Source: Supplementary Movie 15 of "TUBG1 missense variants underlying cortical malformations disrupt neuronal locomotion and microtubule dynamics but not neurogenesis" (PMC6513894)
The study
The authors examine four variants of the human γ-tubulin gene TUBG1, found in people with malformations of cortical development, using mouse embryo brains, a knock-in mouse, cell lines and skin fibroblasts from affected subjects.

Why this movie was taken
It is one of a set of live recordings of microtubule growth in fibroblasts from three unrelated controls and two affected subjects. This one shows human fibroblasts from the subject carrying Thr331Pro, transfected with EB3-GFP. EB3 binds the growing plus ends of microtubules, so moving bright spots (comets) report growing ends. Single greyscale panel, spinning-disk confocal, 60x objective, 37 °C. There is no printed clock, label or scale bar. The movie description says one image every 500 ms for 1 min; the Methods say every 200 ms for 2 min, so the frame interval is uncertain. The file has 601 frames.

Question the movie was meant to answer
How do EB3-marked microtubule ends move in fibroblasts carrying this variant, and at what speed?

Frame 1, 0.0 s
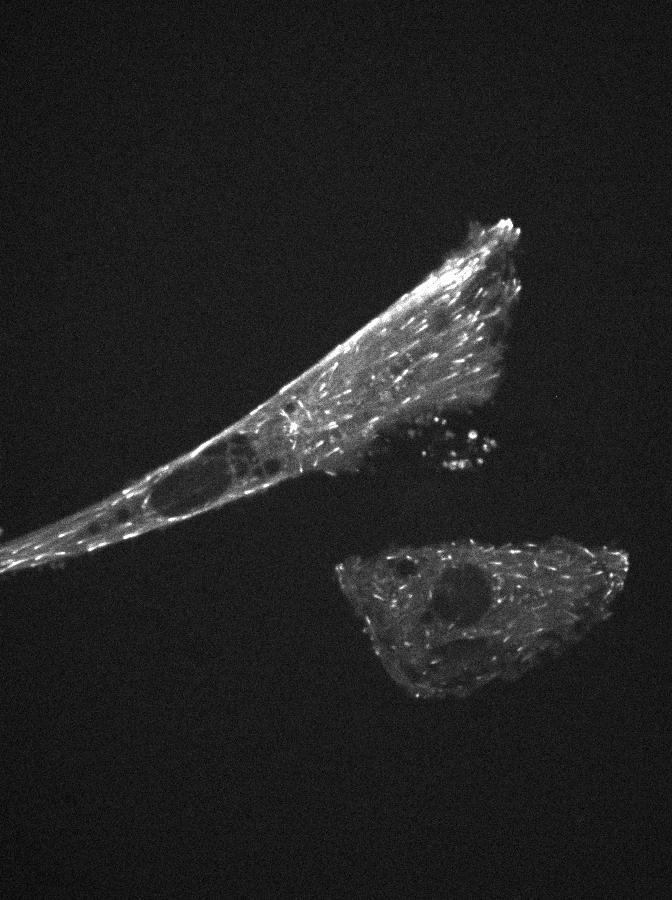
Two fibroblasts carrying γ-tubulin Thr331Pro are alive and, to judge from their many EB3 comets, still building microtubules. Normally, γ-tubulin ring complexes, concentrated at the centrosome, template new microtubules and cap their minus ends, while tubulin adds at the plus ends. EB3 binds the freshly assembled lattice there and leaves as GTP hydrolysis matures it, so each comet marks one growing end, and its length reflects growth speed and how long that binding region lasts. The experiment asks whether the variant alters how those distant ends grow, which is a separate question from whether nucleation still occurs.

The elongated cell is polarised: its nucleus, which excludes EB3-GFP, lies in the narrow part of the body, and a broad lamella fans out ahead. Between them, a bright focus with short streaks radiating from it is probably the centrosome, suggesting that nucleation or anchoring persists there. Comets in the lamella align with the cell's long axis, and the intense lateral edge probably holds bundled microtubules, perhaps with EB3 along their lattice. The smaller cell has shorter, less uniformly aligned comets around its nucleus and along its margin, without an obvious focus. Direction and speed cannot be read from one frame.

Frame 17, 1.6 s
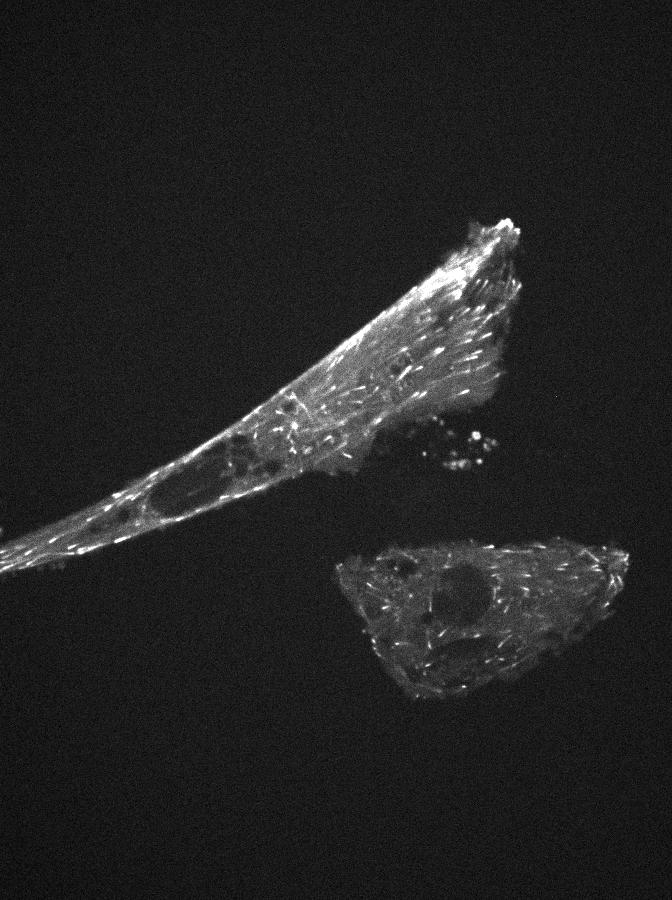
Microtubules in the lamella of the elongated cell are growing outward, from the cell body toward the leading edge, so plus ends here mostly face the periphery. Individual comets keep their orientation while advancing along their own axes, and several more lie just behind the edge by the end. Because the cell outline and nucleus barely move, this is tubulin addition at the tips rather than cell displacement.

The focus beside the nucleus stays in place while comets around it rearrange, which strengthens its reading as the centrosome, though no comet is clearly seen leaving it. Advance is uneven: one bright streak in mid-lamella barely moves, and a spot at the edge stays put, perhaps an end held or slowed at the cortex. In the smaller cell, comets have changed position around the nucleus, but their paths are less certain.

Without a scale or a settled frame interval, these steps give direction but not speed, and do not show whether the variant alters growth.

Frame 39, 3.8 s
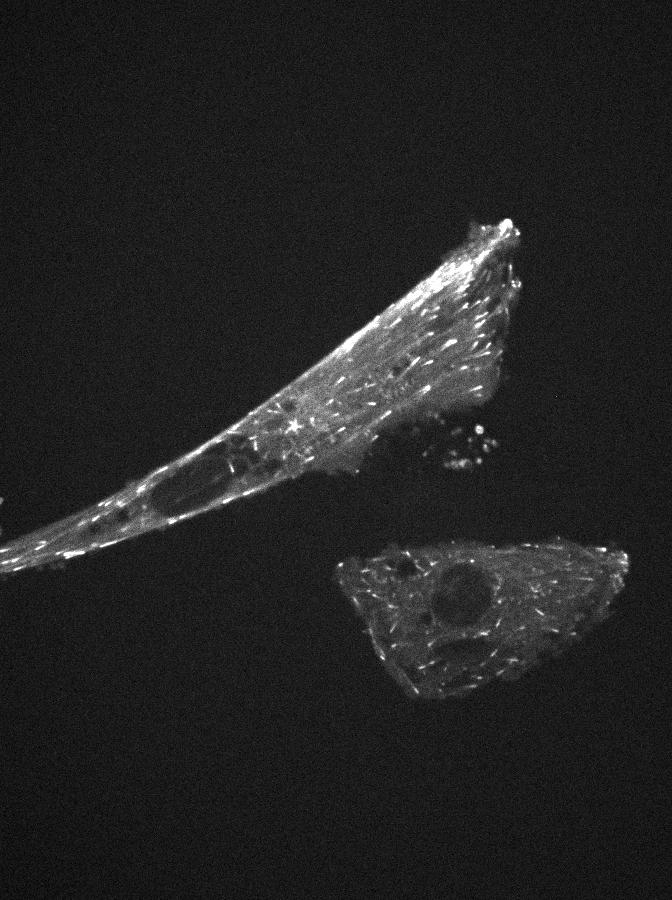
The centrosome of the elongated cell now looks like an active source of microtubules: the focus beside the nucleus brightens in the second half of the interval and becomes a small star, with several short EB3-marked arms meeting at one point. The simplest reading is that several plus ends have just begun growing from the same site, probably off γ-tubulin ring complexes in the pericentriolar material. A slight shift in focus could also brighten it, but would less easily explain new arms. If these are new microtubules, Thr331Pro has not abolished centrosomal nucleation, which would fit a heterozygous variant with normal γ-tubulin still present.

Comets in the lamella keep advancing along the long axis toward the leading edge, where the persistent spot still holds its place. The smaller cell also keeps growing microtubules around its nucleus and margins, still without a comparable star. None of this yet tells us growth speed, or whether nucleation is normal in amount.

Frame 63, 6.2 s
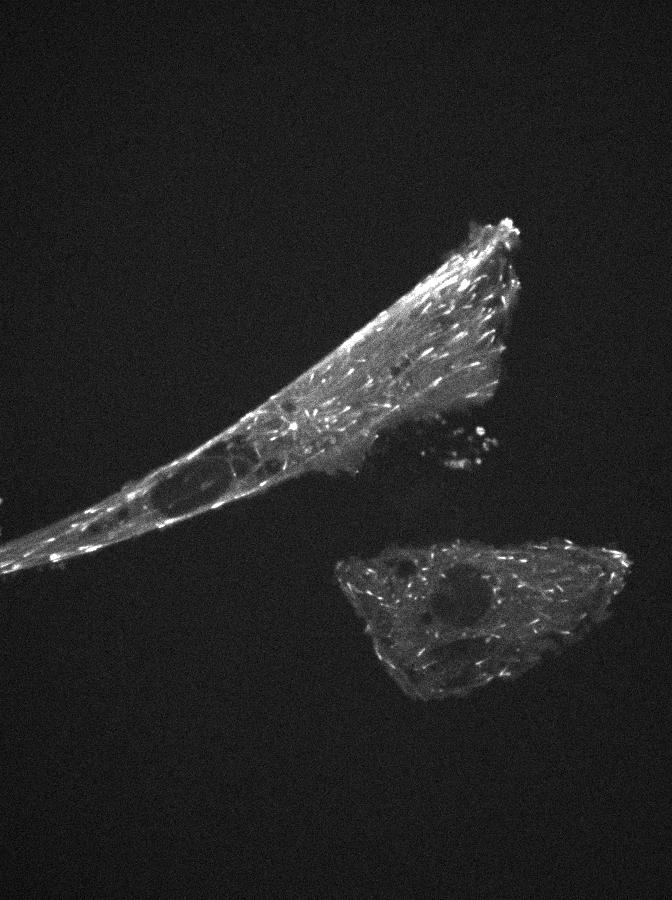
The centrosome of the elongated cell now sends out some of the microtubules it had just started, most clearly toward the nucleus. The star keeps its arms until about 4.6 s; by about 5 s a compact bright focus remains, and on its nuclear side a pair of EB3-marked ends grows steadily away. This is what nucleation at the centrosome should look like: EB3 rides the growing tips outward, while the older lattice behind them, which may still be anchored there, loses EB3 and fades from view. A focus shift alone would not explain it, so the case for active centrosomal nucleation despite Thr331Pro is stronger. The short comets gathering on the lamella side are weaker evidence, because the steepest pair traces back to a spot already separate from the star. The focus that remains may be EB3 held at the centrosome or further microtubules just starting.

From about 5.4 s a faint EB3-marked line also runs from the focus, beside a vacuole, to the straight lateral edge, so at least one microtubule probably reaches that edge directly. In the lamella, comets keep growing toward the leading edge, and some now reach its lower margin. The smaller cell also keeps renewing its comets around the nucleus and margin, without forming a star.

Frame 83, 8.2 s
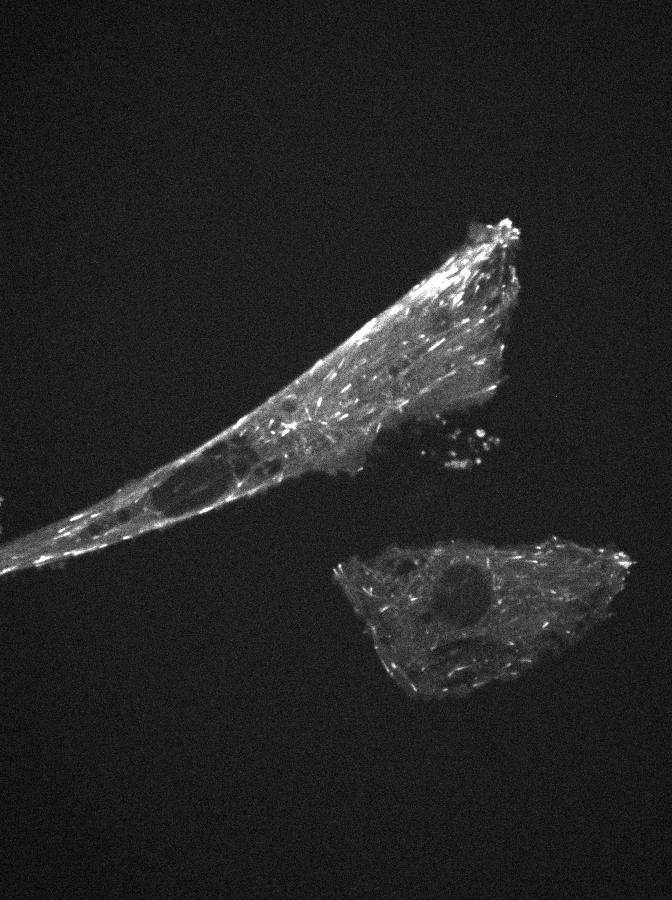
The centrosome of the elongated cell appears to be starting microtubules again. Its compact focus opens from about 6.8 s into short EB3-marked arms along the line between nucleus and lamella; the lamella-side arm is brief, and by 8.2 s most of the arms lie on the nuclear side. This favours the idea that the focus contained newly starting ends, and points to repeated nucleation despite Thr331Pro. The long comets fanning into the lamella just ahead of it were already separate before the arms appeared, so they are not its products.

At 7.0 s comets in both cells advance about twice their usual step, and again somewhat more than usual near 8 s, while the cell outlines stay put. Individual ends keep their direction and can still be followed, so a recorded frame or two is probably missing there, and the larger step must not be read as faster growth.

Otherwise lamellar microtubules keep extending along the long axis, and one tip reaches the lower corner of the leading edge. In the smaller cell, a pair of comets advances into the pointed corner farthest from the bright tip, so its microtubules also reach the periphery, still without a visible star.

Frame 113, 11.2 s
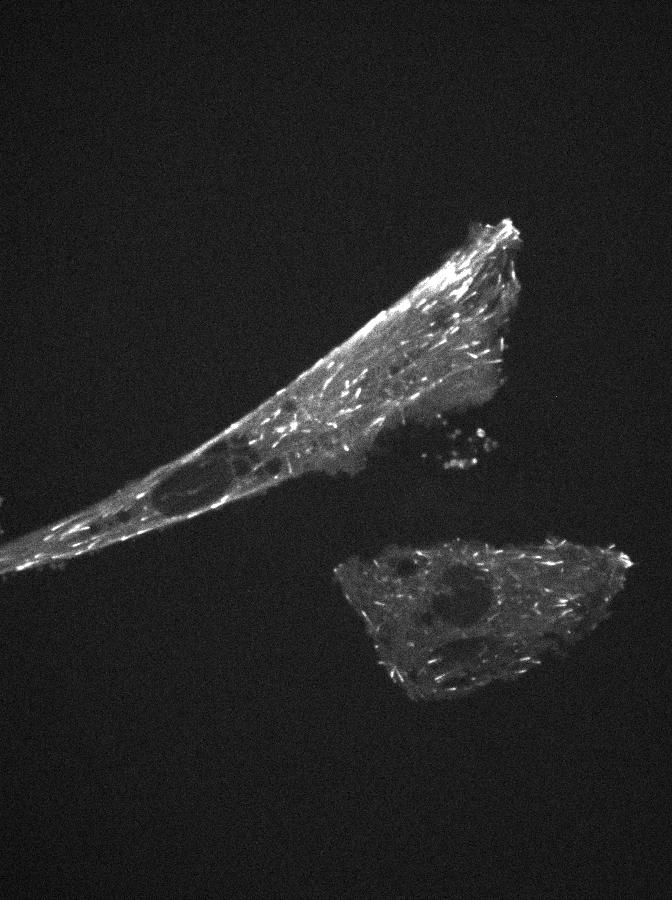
The elongated cell keeps its microtubule array renewed from the centre outward while some ends stop growing at the edge. The centrosomal focus holds a compact cluster of short arms until about 10.7 s, then loosens into separate comets. This resembles the earlier bursts, though comets crossing here from elsewhere cannot be excluded. Further out, plus ends fan through mid-lamella, and one comet now points toward the lower side margin, so growth is not confined to the long axis.

The tip that had reached the lower corner of the leading edge fades from about 9.7 s. It has probably lost its EB3-binding cap on meeting the cortex, meaning a pause or the start of shrinkage; EB3 cannot tell which. Nearby, other comets arrive at differing angles.

In the smaller cell, comets become more conspicuous near the bright tip and along the lower margin. Its nuclear outline also becomes less distinct, so a slight focus change may contribute, and this is not firm evidence of more growth.

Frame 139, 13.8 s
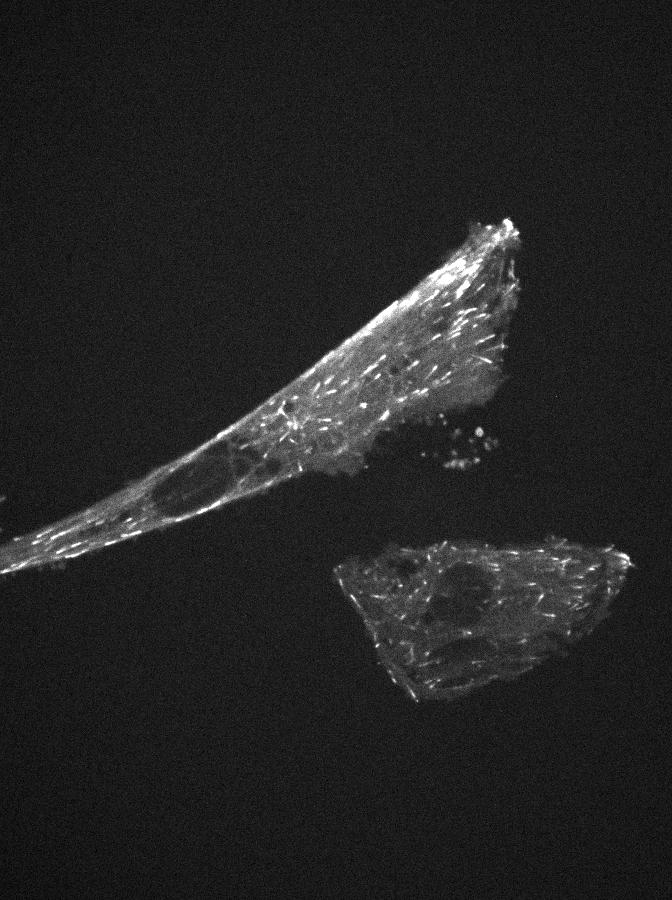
The centrosome of the elongated cell is probably starting another group of microtubules. Its loose focus becomes a sharp star at about 12.5 s, and by 13.8 s the arms are thinner and beginning to separate. One arm links the focus to the flank of the neighbouring vacuole at about 12.4 s; by 13.8 s its outer end has parted from the focus and lies closer to the straight lateral edge. At least one end therefore grows away from the lamella, so outgrowth here looks radial, although other comets meet it beside the vacuole and form a Y. The lamella's strong alignment probably arises farther out, where cell shape and existing microtubules guide the ends. Repeated stars at one fixed site are hard to explain by chance crossings.

The comet that pointed toward the lower side margin fades at about 12.5 to 13 s, so that end probably paused or began shrinking, though leaving the focal plane could look the same. Other lamellar ends keep advancing.

In the smaller cell, EB3-marked ends line the steep side margin, and one reaches the lower corner, suggesting that microtubules there follow the cell edge. Whether growth speed is altered remains unknown.

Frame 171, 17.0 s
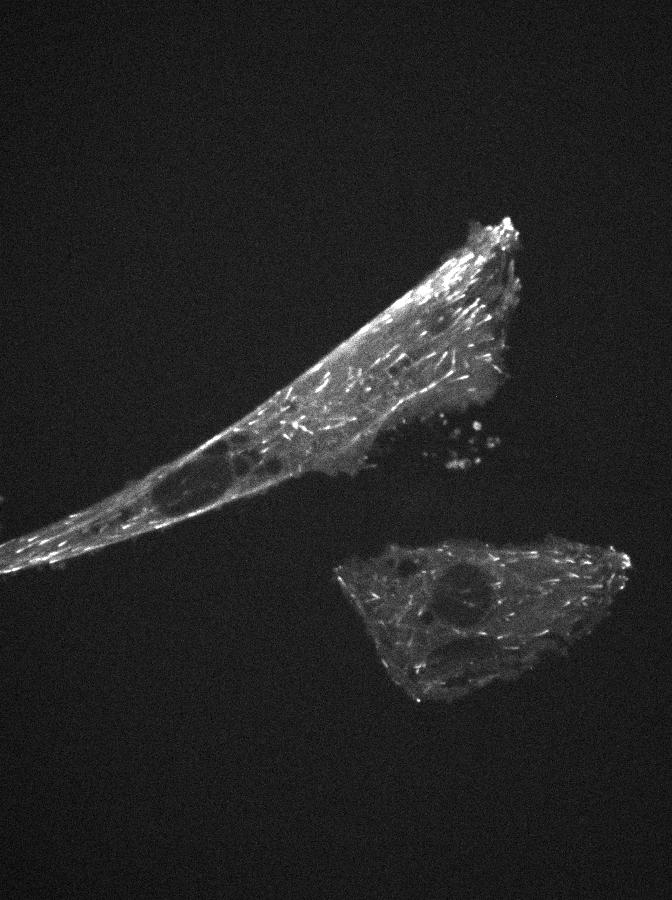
Microtubules in the elongated cell are now growing in single file along its concave lower margin. From about 15 s separate EB3 comets there line up into a nearly continuous curved track, and by 17.0 s the leading ends have followed the bend toward the lower part of the lamella. Several ends are probably being steered by the cell edge, or by microtubules already laid along it, so growth direction is set locally as well as by the origin at the centrosome.

Near the leading edge, a few comets now point steeply across the long axis, so alignment there is looser than before. One end that reached the edge early makes little further headway, probably slowed by the cortex.

The EB3-marked end that had passed the vacuole beside the centrosome reaches the straight lateral edge by about 15 s, so microtubules supply that side too. The centrosomal star persists, with elongated comets on its lamella side, consistent with continuing outgrowth. In the smaller cell, comets thin out along the steep margin while others still point toward the bright tip; its nucleus sharpens too, so a focus change may contribute.

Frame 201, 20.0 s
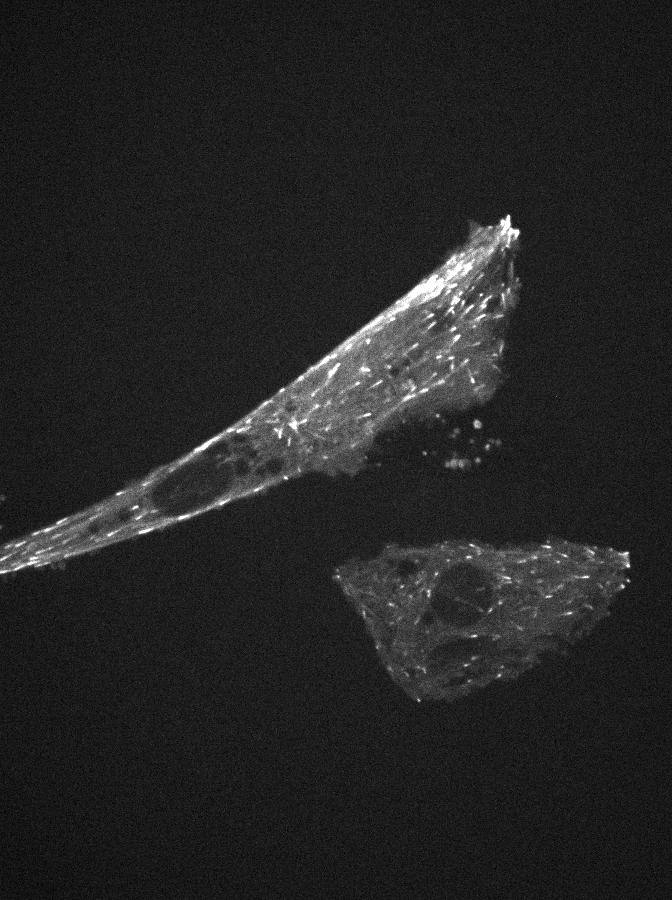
The file of microtubules growing along the elongated cell's concave lower margin is thinning. The nearly continuous EB3 track lasts until about 18.5 s, then breaks into shorter, spaced comets. The leading ends have probably passed into the lamella or stopped growing, with fewer following, so the edge guides passing ends rather than holding a permanent EB3-coated bundle. At the lower corner of the leading edge, the end that had stalled fades from about 18.5 s, consistent with loss of its EB3-binding cap after a period held at the cortex.

The centrosome rearranges its arms, with an angled pair on the nuclear side at 17.5 to 18 s, then gathers into a compact, bright star by 19 to 20 s. Another round of nucleation is the likeliest cause, giving further evidence of continuing activity with Thr331Pro, but not of its normal rate.

In the smaller cell, a thin EB3-marked line now crosses the nuclear area, so a microtubule probably grows over or under the nucleus.

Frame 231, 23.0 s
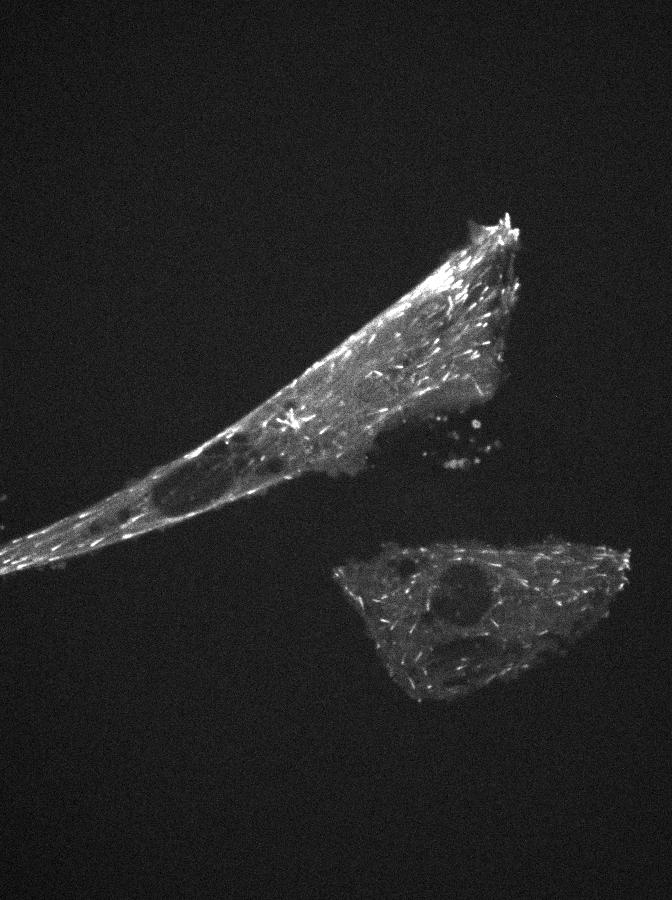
The centrosome of the elongated cell is growing another, larger set of microtubules. Its compact focus brightens steadily from about 20.8 s, short arms emerge from it by about 21.8 s, and at 22.6 to 23.0 s several distinct arms point toward the lamella, the vacuole and back toward the nucleus. The whole build-up takes a second or two of recorded time and can be followed frame by frame. Arms that emerge from one fixed site and lengthen together again fit ongoing nucleation with Thr331Pro, better than comets converging from elsewhere.

In the lamella, one end grows steeply toward the lower corner throughout this interval, at an angle to the main array, so it is not captured by the microtubules lying along the long axis. Near the intense lateral edge, obliquely angled ends crowd together.

In the smaller cell, the EB3-marked line across the nucleus fades by about 22 s, as expected once a growing end has moved on, while comets continue along the upper margin toward the bright tip.

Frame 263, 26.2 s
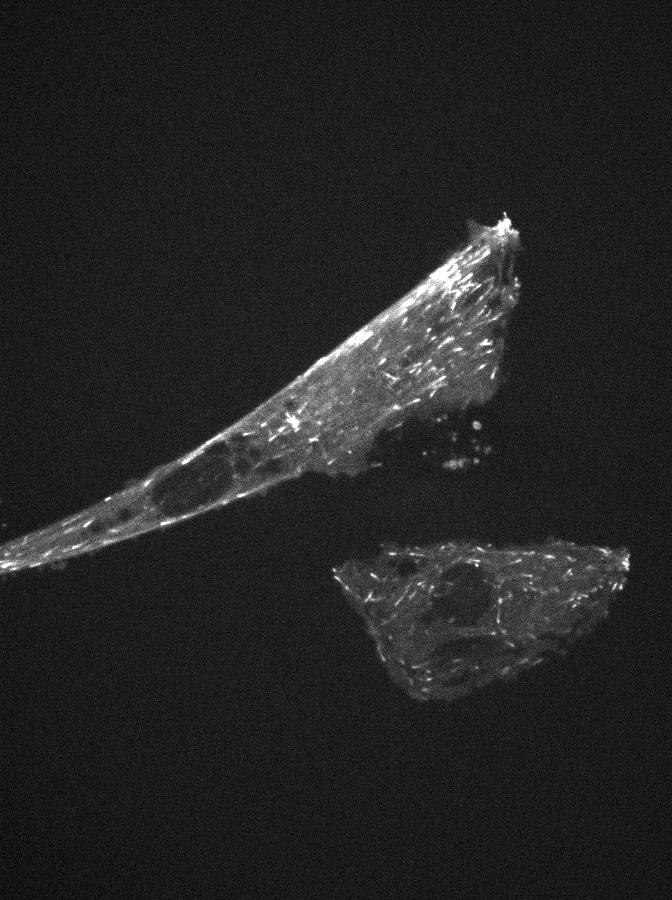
The centrosome of the elongated cell is releasing the large set of microtubules it had just started. The broad star keeps several arms until about 25 s; by 26.2 s a compact focus remains, with separate comets around it, mostly short. This repeats the earlier cycle of clustered starts and outward growth, so nucleation at this site continues with Thr331Pro.

In the lamella, the steep end at the lower corner fades by about 24.6 s, so it probably lost its EB3-binding cap at the cortex. Fresh ends advance along the concave margin and in loosely parallel groups above it, again suggesting guidance by the edge or by existing microtubules. Near the intense lateral edge, steep ends still cross the main axis.

In the smaller cell, from about 25 s, EB3-marked ends line up beside the nucleus, on the side facing the bright tip, so microtubules probably bend around it. The nuclear outline blurs at the same time, so a focus change may have brought this track into view.

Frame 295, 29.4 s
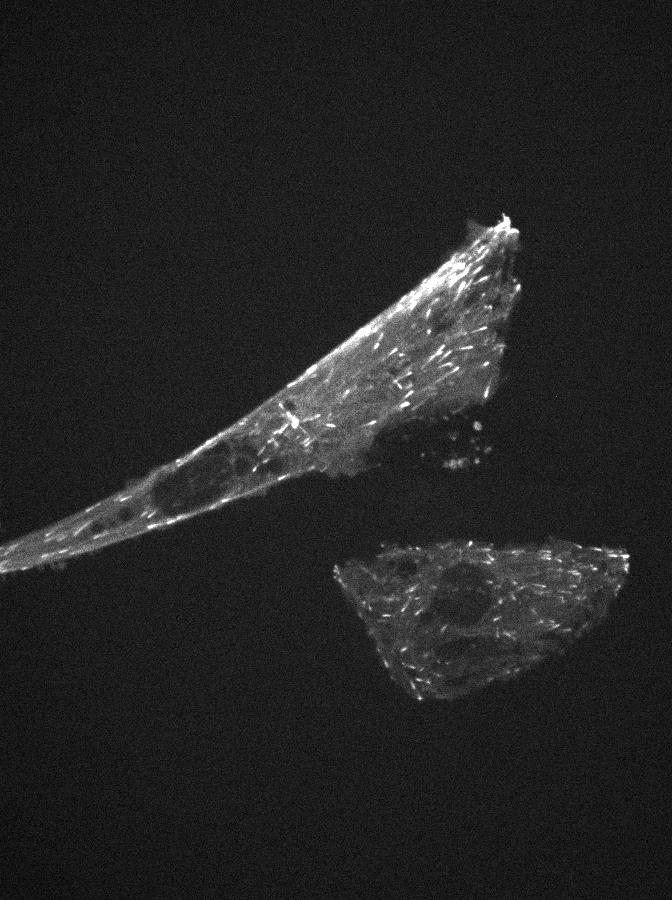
The centrosome of the elongated cell is sending out another set of microtubules. Its compact focus lengthens into a star from about 27.8 s, and by 29.4 s it has clear arms toward the straight lateral edge, the concave side and the nucleus, with separate comets beyond them. The arm toward the lateral edge lengthens past the neighbouring vacuole, so a tip can be followed away from the centre. Growth in several directions from one centre fits renewed nucleation with Thr331Pro better than comets crossing from elsewhere, though the number of new ends still cannot be counted.

Along the concave margin, the EB3-marked ends become sparse by 29.4 s, so the supply there again comes and goes. At the front, a steep end runs down just inside the leading edge and nears its lower corner. It comes along the edge rather than across the lamella as the previous one did, so the cortex is probably steering it. In mid-lamella an end keeps a transverse direction across its neighbours, so alignment is not absolute.

In the smaller cell, the bent track beside the nucleus breaks up as its ends move on or stop growing. Comets near the bright tip line up along the upper margin, and another marks the lower corner.

